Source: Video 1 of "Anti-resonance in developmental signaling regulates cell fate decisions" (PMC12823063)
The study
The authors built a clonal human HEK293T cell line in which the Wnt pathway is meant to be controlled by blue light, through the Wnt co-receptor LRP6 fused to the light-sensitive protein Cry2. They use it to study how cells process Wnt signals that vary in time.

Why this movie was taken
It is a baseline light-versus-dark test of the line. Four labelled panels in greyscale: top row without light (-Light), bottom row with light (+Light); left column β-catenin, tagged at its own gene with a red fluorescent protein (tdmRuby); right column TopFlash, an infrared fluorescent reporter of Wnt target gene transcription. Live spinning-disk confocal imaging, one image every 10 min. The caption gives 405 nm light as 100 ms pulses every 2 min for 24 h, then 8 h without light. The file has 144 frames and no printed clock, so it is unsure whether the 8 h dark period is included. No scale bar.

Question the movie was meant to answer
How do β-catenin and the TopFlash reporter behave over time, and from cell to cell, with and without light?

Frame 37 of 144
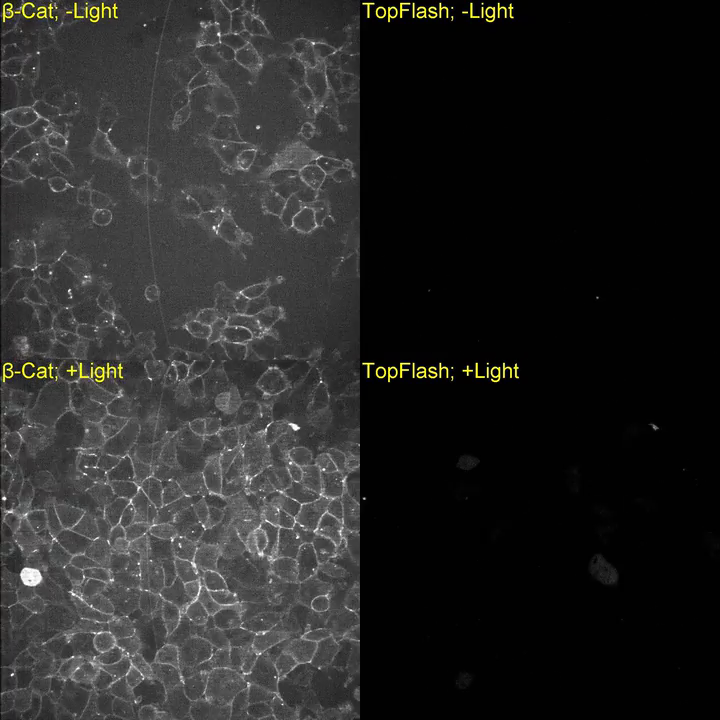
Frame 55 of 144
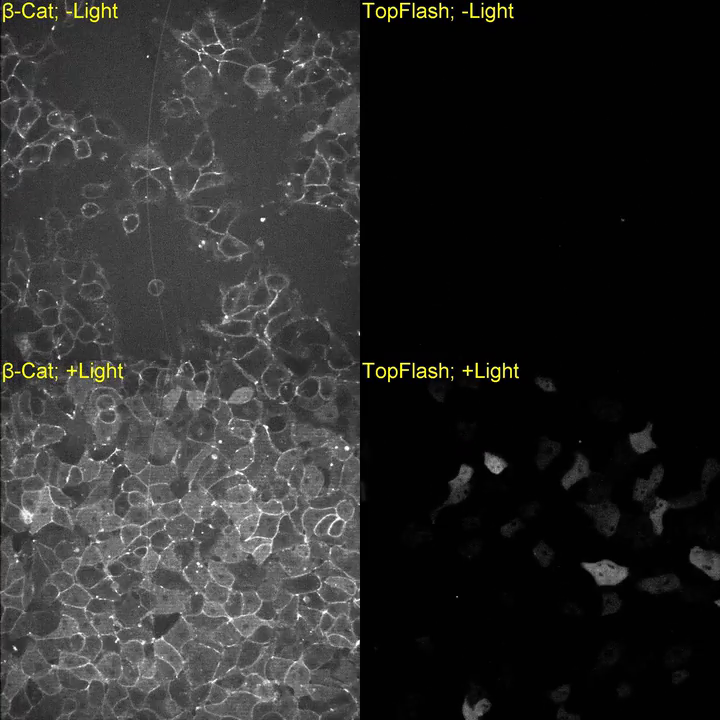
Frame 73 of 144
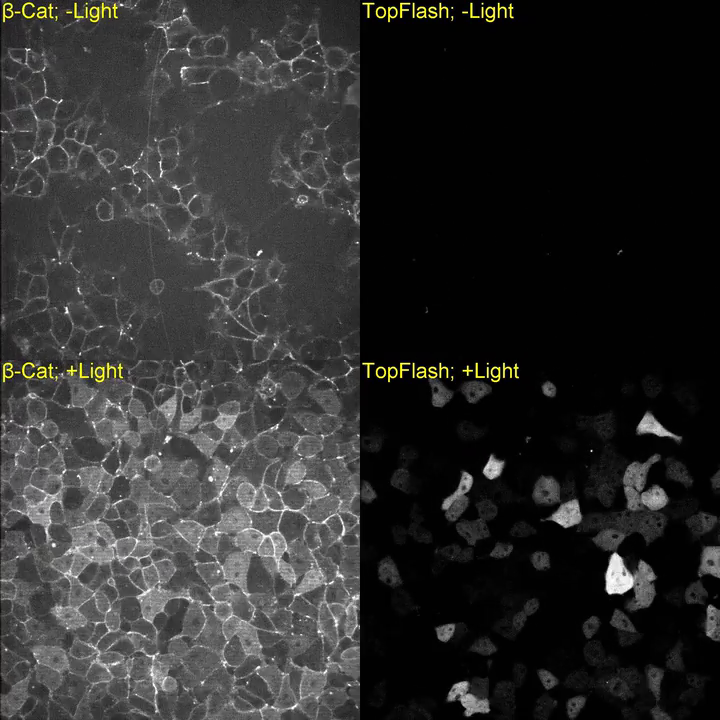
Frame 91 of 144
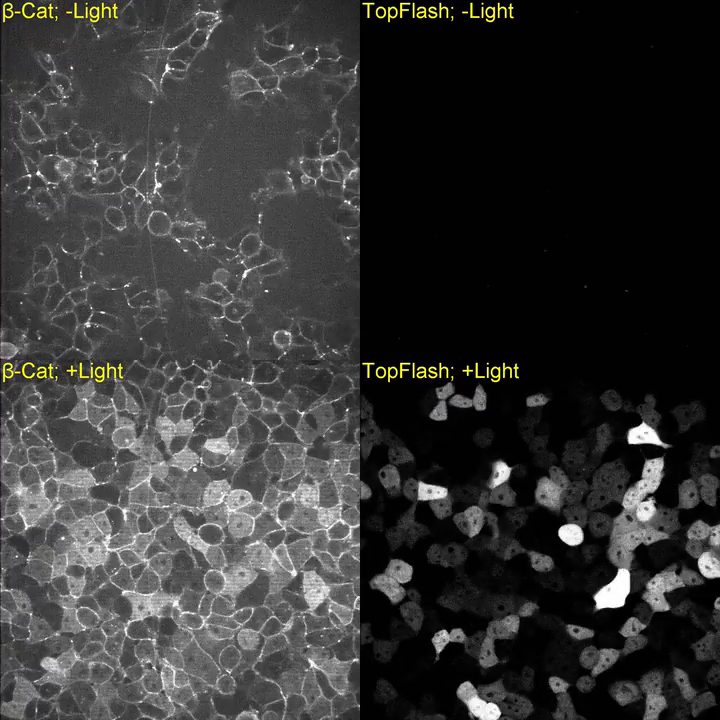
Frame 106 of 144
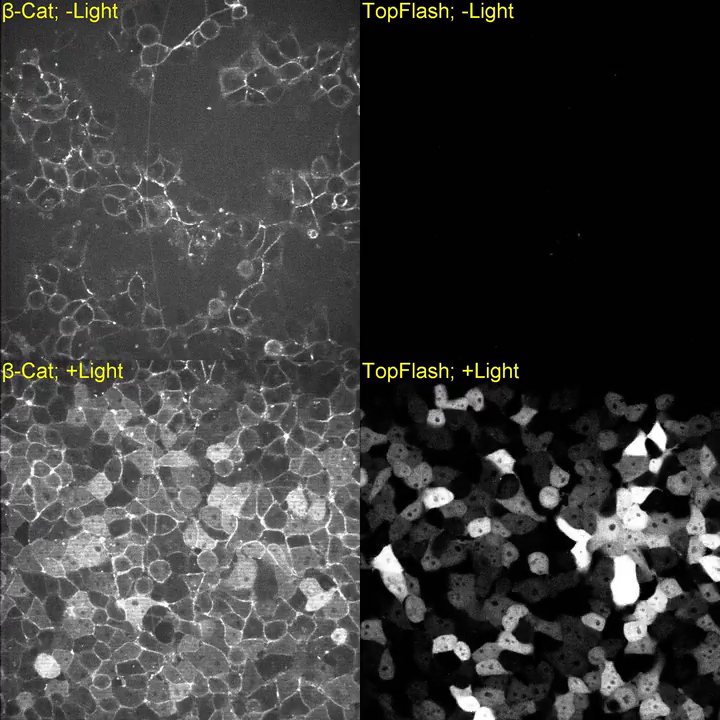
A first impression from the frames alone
The first and strongest Wnt reporter cell never visibly fills with β-catenin. TopFlash appears in this cell at about 4.5 h and climbs to the display ceiling, while the tagged β-catenin beneath it stays hollow from about 7 h to at least 20 h. Reporter memory cannot explain this, because the reporter is still being made. Possible causes are an untagged CTNNB1 allele carrying the signal, a very active reporter insertion, a response to a small or relative change in β-catenin, or β-catenin-independent reporter activity. If common, such cells would break the use of total β-catenin as a proxy for transcriptional output in a clonal line.

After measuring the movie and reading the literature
Early Wnt reporter cell shows little β-catenin rise
In a human cell line where blue light switches on Wnt signalling, the first cell to light up its Wnt reporter climbed to the top of the display while its fluorescently tagged β-catenin barely rose; most other early responders were not this dark, and the cause is untested.

What cannot be settled comes first: no genotype, total β-catenin stain, target RNA, z-stack or second movie exists here, so the cause is open.

Light in this line should let β-catenin fill the cell and then switch on TopFlash. One cell, the only one tracked in full, hardly follows that order. Its reporter appears at about 5 h and rises 32 grey levels per hour until it clips near 13 h. Tagged β-catenin under the same outline goes from about 71 to 77 while its surroundings go from 87 to about 130. The slope is small but not zero, a quarter of the field median and half that of the field's darkest areas. Since true background is unknown, a hidden fold rise is possible. Outlines agree within about two pixels, and borrowing the cell's shape from two hours away weakens the match, so stacked cells are unlikely. It stays dark by measurement to 16 h and by eye to about 20 h. It responded first, but another cell with typical to high β-catenin was brighter until about frame 60.

It is not the rule. Only 1 of 8 responders at frame 45 was extremely dark, rising to 6 of the 10 brightest at frame 82 by a measure that exaggerates darkness. Over about 300 segmented regions, tagged β-catenin hardly predicts reporter (rho -0.02 to 0.14). A negative relation among responders at frame 110 (-0.39; -0.29 unclipped) is weak at frame 91 and gone there without clipped regions. It comes mainly from dim responders being β-catenin-rich; hot regions sit close to non-responders. The segmentation splits large cells, including this one, so those p-values are too small. I do not claim an inversion.

My inference is that cells differ in reporter gain and in how much β-catenin is visible, so a small rise suffices in a sensitive cell. A dim rim at frames 37-46 fits a modest tagged pool; an ordinary interior and a normal rim at frame 34 do not. Untagged alleles and fold-change or rate sensing remain live. β-catenin-independent activity is less likely because the unlit field stays dark.

The paper notes variation and credits the cell cycle, which fits 15 hours of one state poorly. Its flow plot and Wnt3a images already show weak coupling without comment, and the flow plot shows no inversion. Kafri 2016 argued that β-catenin level does not set transcription. What remains new is one cell followed in both channels. The observation holds; it is a new case of a known kind, useful as a warning against using tagged β-catenin as a single-cell proxy for output.

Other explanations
Probabilities overlap, since causes can act together.
1. Untagged CTNNB1 carries most of the signal in this cell (0.25). For: dim rim at f37-46; no allele genotype in passages read here or in the parent paper; clones with one untagged allele occur in another knock-in. Against: ordinary interior, clonality. Untested.
2. Fold-change or rate sensing (0.2). For: Kafri 2016; the rise is non-zero and true background unknown. Against: no early transient seen, synthesis steady over 7 h.
3. β-catenin-independent reporter activity (0.07). Against: no reporter in the unlit field. Not excluded for one cell.
4. Stacked cells or misregistration (0.05). Against: offset <=2 px, shape matching. A z-stack is the missing test.
5. Display, bleaching or bleed-through (0.03). Clipping caps TF; bleed-through has the wrong sign.
6. Cell-cycle phase alone, the authors' view (0.1). Against: dark from f30 to about f120 (15 h). Cycle phase was not measured.
7. Feedback from high output lowering β-catenin (0.07). For: negative relation at f110. Against: the cell was never high, and hot regions differ little from TF-negative regions.

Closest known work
Nearest opened: PMC5161448 (Kafri 2016, read by search terms). Same: β-catenin level is not what tracks transcription (they argue rate of change), and accumulation varies between cells. Differs: YFP-β-catenin and cyclin D1 transcription were compared from separate experiments. LEFT AS NEW: one cell followed in both channels, with steady reporter synthesis and almost no tagged endogenous β-catenin rise.
PMC9457612 (opened): Lach 2022, parent tdmRuby3-β-catenin line; responders and non-responders in an isogenic population; no such discordance in the passages read.
PMC8752093 (opened): tagged HCT116 clones, some with an untagged allele; tag functional in bulk.
PMC8341982 (opened): HAP1 clones with no untagged CTNNB1, bulk reporter normal.
PMC10399980 (opened): optoWnt hESC, heterogeneity discussed, no paired traces in passages read.
PMC12148233 (search abstract only): HUWE1 affects WNT output partly independently of β-catenin abundance.
Searches 21-23, 26-29, 38 gave no direct report; they cover titles and abstracts of open papers only.

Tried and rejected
Rejected: duplicate or spliced frames; misregistration; bleed-through (wrong sign); a whole-field inverse correlation; 'the brightest are the darkest': at f110, 0 of 26 TF>200 regions fall below the 10th β-catenin percentile, 23% below the 25th and 62% below the median; tag absent.
Against my reading and kept: interior slope is non-zero (0.80+-0.15/h); rim rank 0.66 at f34; 7 of 8 mask-picked responders at f45 not extreme; two of the top five cells at f82 have above-typical β-catenin (0.93, 0.73); f110 responders as a group have more β-catenin than TF-negative regions; rim and watershed regions unvalidated and over-split; TF versus region area rho -0.39 at f73.
Not run: true background, paired tracking of many cells, lineage, cell-cycle phase. The 8 h dark phase is not evident (no β-catenin fall).

